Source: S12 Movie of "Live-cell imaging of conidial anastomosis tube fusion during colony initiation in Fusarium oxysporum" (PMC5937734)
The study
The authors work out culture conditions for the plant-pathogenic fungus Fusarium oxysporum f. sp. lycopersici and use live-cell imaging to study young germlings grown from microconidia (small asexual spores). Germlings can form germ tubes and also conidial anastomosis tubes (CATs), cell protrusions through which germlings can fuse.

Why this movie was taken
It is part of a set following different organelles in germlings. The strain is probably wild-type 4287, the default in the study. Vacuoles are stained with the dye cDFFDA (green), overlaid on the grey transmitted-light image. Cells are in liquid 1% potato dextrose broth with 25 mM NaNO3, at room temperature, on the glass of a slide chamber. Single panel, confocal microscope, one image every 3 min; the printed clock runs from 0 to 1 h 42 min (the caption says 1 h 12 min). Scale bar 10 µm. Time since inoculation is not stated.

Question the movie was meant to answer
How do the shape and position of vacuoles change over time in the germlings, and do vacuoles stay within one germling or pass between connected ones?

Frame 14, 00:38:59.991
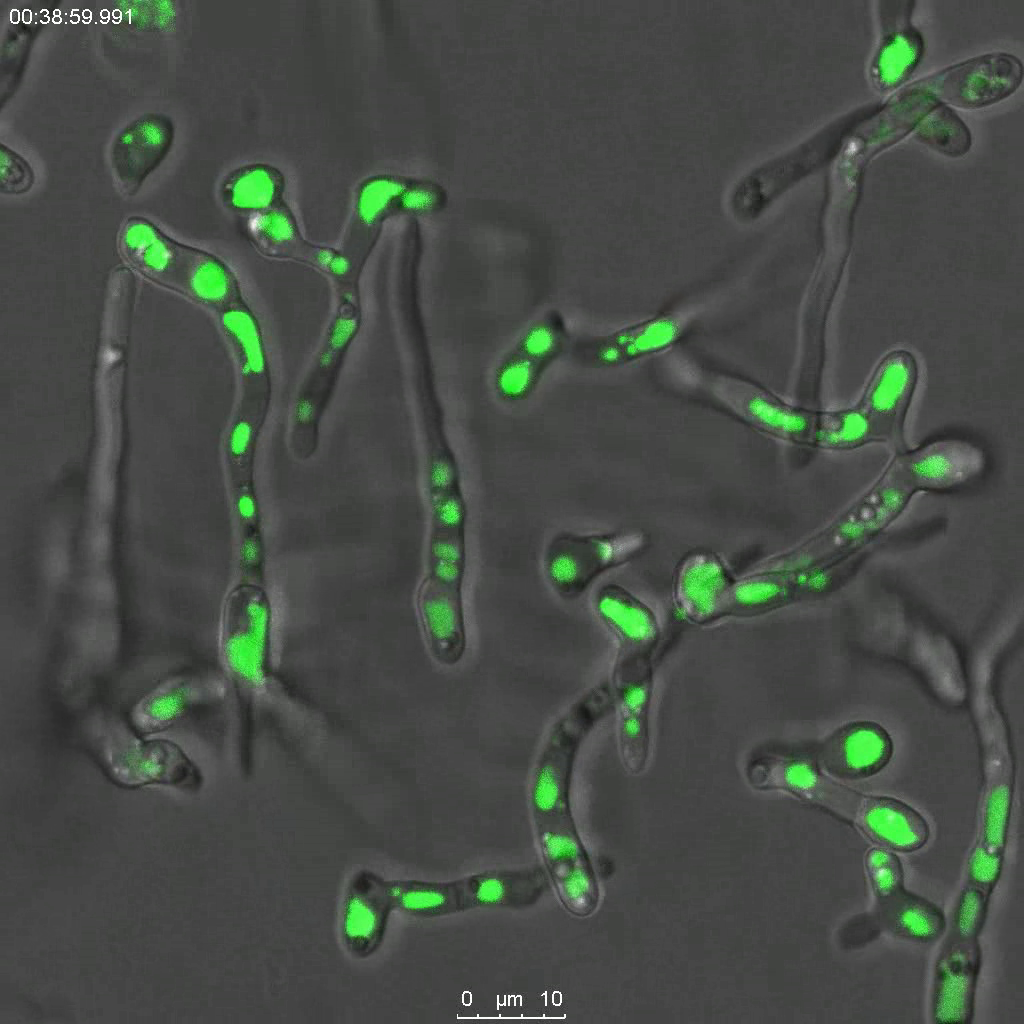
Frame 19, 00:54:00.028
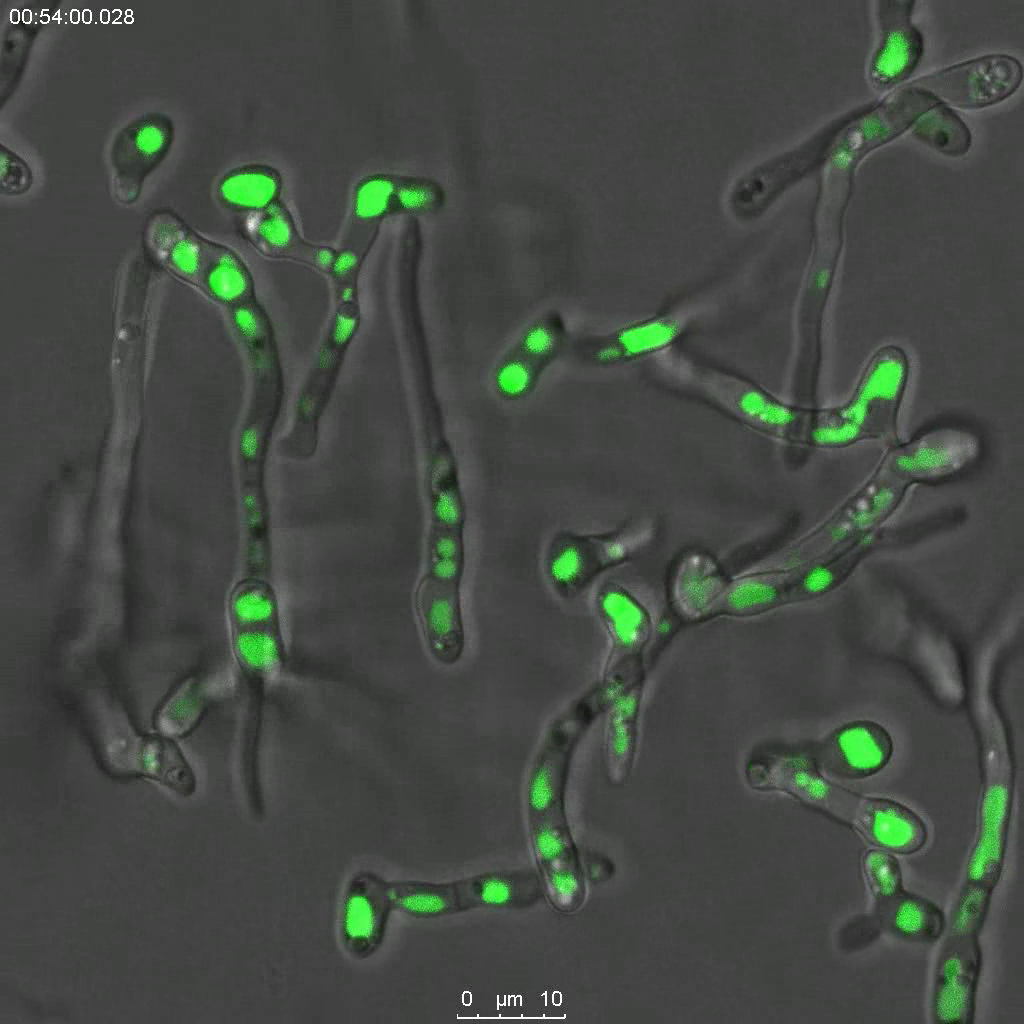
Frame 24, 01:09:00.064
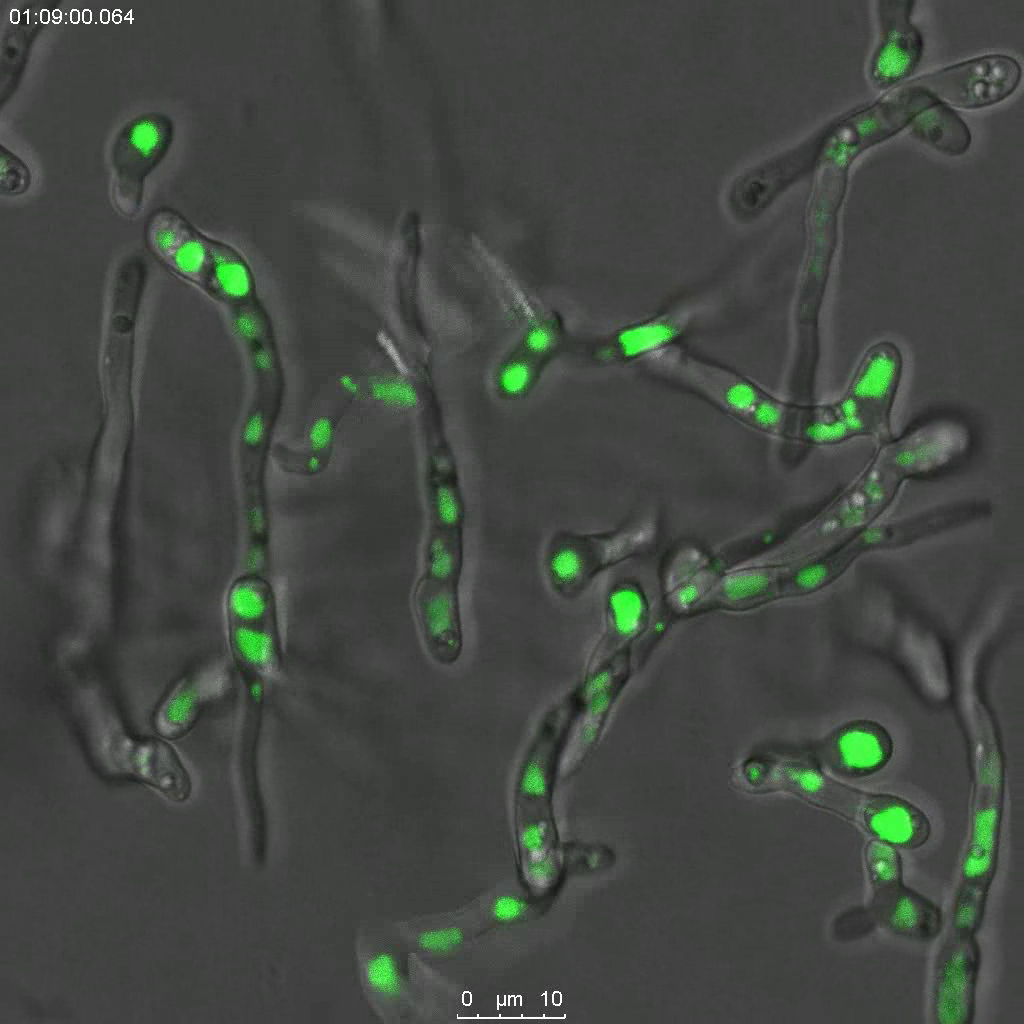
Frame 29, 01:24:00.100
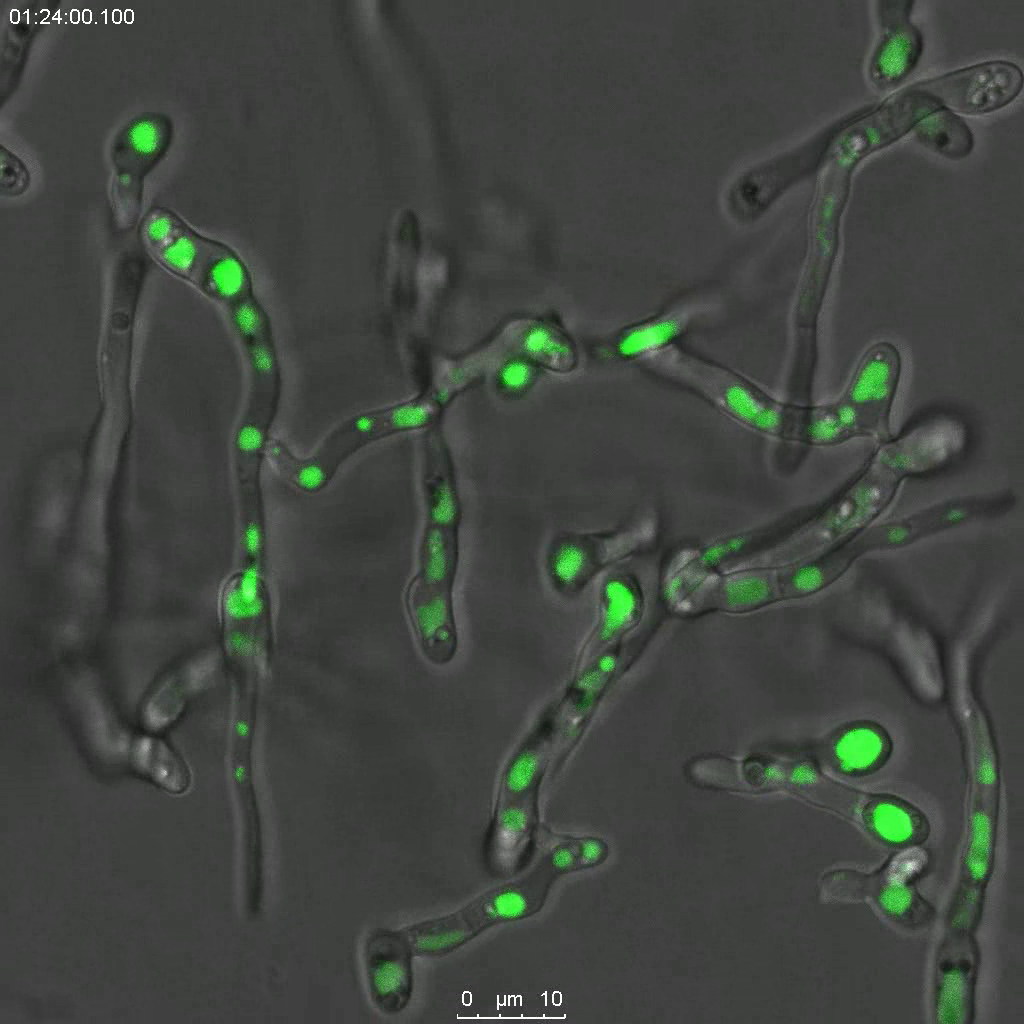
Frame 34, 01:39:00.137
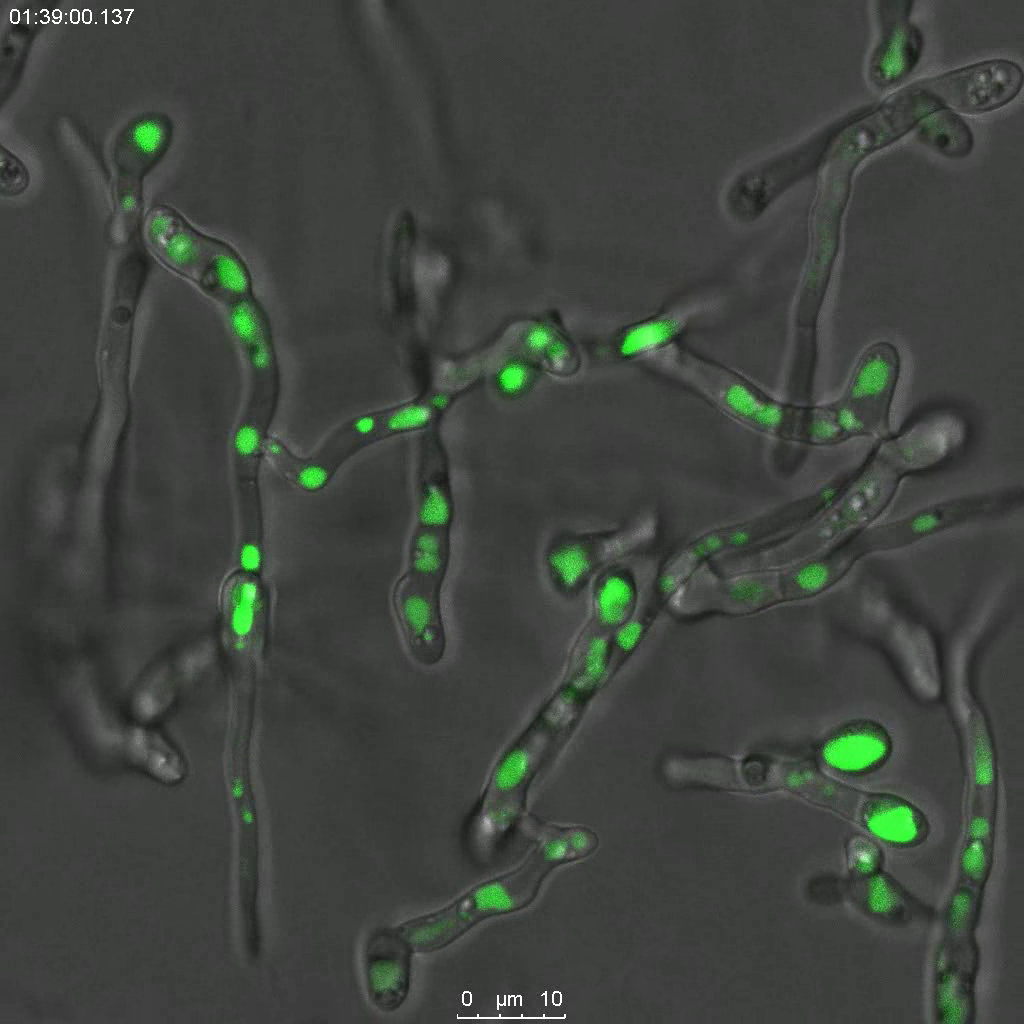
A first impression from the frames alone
Tube tip swells, turns sharply, and resists a jolt within minutes of contact. Frames: the tip widens on the side facing the bent germling (about 17-19), turns roughly a right angle, and meets the flank by about frame 22. By frame 24, at most two intervals later, the rest of the forked germling is thrown aside, yet the tip stays on the flank and remains there to the end. Known: fungal CATs home toward partners and adhere before fusing. Inference: the jolt acts as an accidental pull test, suggesting load-bearing adhesion within about 3-6 min of visible contact. The swelling before the turn suggests that the growth site is re-aimed over a short range.

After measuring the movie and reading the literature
A new fungal contact survives one jolt
In one event, a nearly stalled fungal tube sprouted sideways onto a neighbour that was itself drifting closer, and when the rest of its cell was swept aside roughly 9 to 18 minutes after they appeared to touch, the tip stayed in place.

This is one event in one movie, so it describes a single pair of germlings. There is no z-stack, known force, repeat, isolated-tube control or fusion marker.

The forked germling's tube had almost stopped lengthening. Between frames 16 and 20 (12 min) the side of its apex facing the bent germling grew about 1.4 µm outward while the opposite wall stayed put, making an elbow of roughly a right angle. That is better called a lateral outgrowth than a turning tip. The neighbour also moved: it had jumped away at frames 10-11 and slid back about 1.0 µm toward the tip after frame 16, some 40% of the gap closure. The outlines were in optical contact by frame 20 (57 min), earlier than the reader's frame 22, though the halo hides the exact moment of wall contact.

A slight shift of the tube is already visible in frame 22, 3-9 min after optical contact. The large swing began between frames 23 and 24, roughly 9-18 min after contact, or 3-9 min if frame 22 is the true contact. The elbow moved several micrometres, yet the tip stayed at the flank to the end.

Was it held by the neighbour or by the glass? Before contact, the neighbour moved at least 4 px in four intervals and the tip did not follow in any of them. After contact, only two intervals test this: one agrees clearly and one partly. The free shaft moved in both, so the test is confounded. In other intervals the tip patch moved by 2-6 px while the neighbour was still, which pivoting or a moving vacuole could explain but which also counts against a simple rigid bond. A lower-right clump separated from its neighbour in the same period, so touching alone does not guarantee holding.

Fusion before the swing is unlikely but not excluded. The paper's fastest fusion took 42 min from first projection, against about 21-24 min here, and the small vacuole at the joint stays separate from the neighbour's in frames 29-34.

The source paper already shows the ordinary parts: a sharp turn and attachment (Fig 7, S6), tip-to-side fusion (Fig 8) and displaced linked germlings (S7). Its Fig 18 uses another pair from this movie. Adhesion as a step before wall dissolution is established in Neurospora. What remains new is a single uncalibrated pull on one young contact; a designed test with flow or tweezers would be needed to make it a finding.

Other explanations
1) Tip held mainly by glass: about 15%. For: glass adhesion is a prerequisite for CATs here, and a glued tip would also hinge. Against: the tip shifted with the partner in 1 clear and 1 partial interval. It may be held by both.
2) Tip over or under the partner, held by friction or chance: about 5%. Against: same focus, outlines abut, stays about 33 min. No z-stack.
3) Already fused when swung: about 7%, not exclusive of the main reading. For: in S6 attachment is given at 53 min and opening at 54.0-54.5 min. Against: the paper's fastest fusion took 42 min from first projection in 15 movies (Fig 9), whereas here the swing came about 21-24 min after the first bulge (frames 16-17); and the vacuole at the joint stays separated from the partner's by a green gap in frames 29-34, although that alone does not rule out a pore.
4) Undirected branching that happened to face the partner: about 10%. One event, no isolated-tube control; S6 shows a similar directed turn.
5) Frame shift, splice or saturation: rejected. Static patches stay within 2 px during frames 22-27.

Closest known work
Nearest: PMC5937734 (opened): same organism, conditions and CAT stages, attachment before wall breakdown, linked germlings displaced by growth (S7). Left as new: one accidental pull on one contact of approximately known age.
PMC8092235 (opened, passages): Neurospora checkpoint between cell adhesion and wall dissolution, so adhesion before fusion is already established; no mechanical test in those passages.
PMC13075794 (opened, passages): oscillating recruitment at tips before fusion; no pull test in those passages.
PMC12561907 (opened, passages): fusion-pore integrity after contact; no adhesion-strength test in those passages.
PMC4831770 (opened, passages): partner recognition before contact; no load.
PMC8780837 (opened, passages): F. oxysporum Ca2+ signalling and CAT homing; no adhesion test in those passages.
Optical-tweezer work on Neurospora CATs is a recalled lead only; searches did not return it.

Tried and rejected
Whole-frame shift: rejected, static patches within 2 px in frames 22-27; the middle tube does drift later (up to 4 px per interval from frame 28), so it is not used as a reference there. Automatic gap in a check locked onto the partner halo (false 1.2 µm), replaced by; edges still carry about 0.3 µm halo uncertainty. Phase correlation unreliable where vacuoles move. Fusion by green signal: a spot reaches the joint but the gap to the partner vacuole persists in frames 29-34 (minimum 2-18) and narrows to 26 in frame 35; no crossing shown, and the measure was not run on a pair known to be fused. Other joints disturbed in the same period: lower-left germling swings but what holds it was not resolved; lower-right clump separates from its neighbour by frame 25. Corrections to my first report: load onset moved from 3-step 6-9 min to 3-9 min; static tolerance from 1 to 2 px.

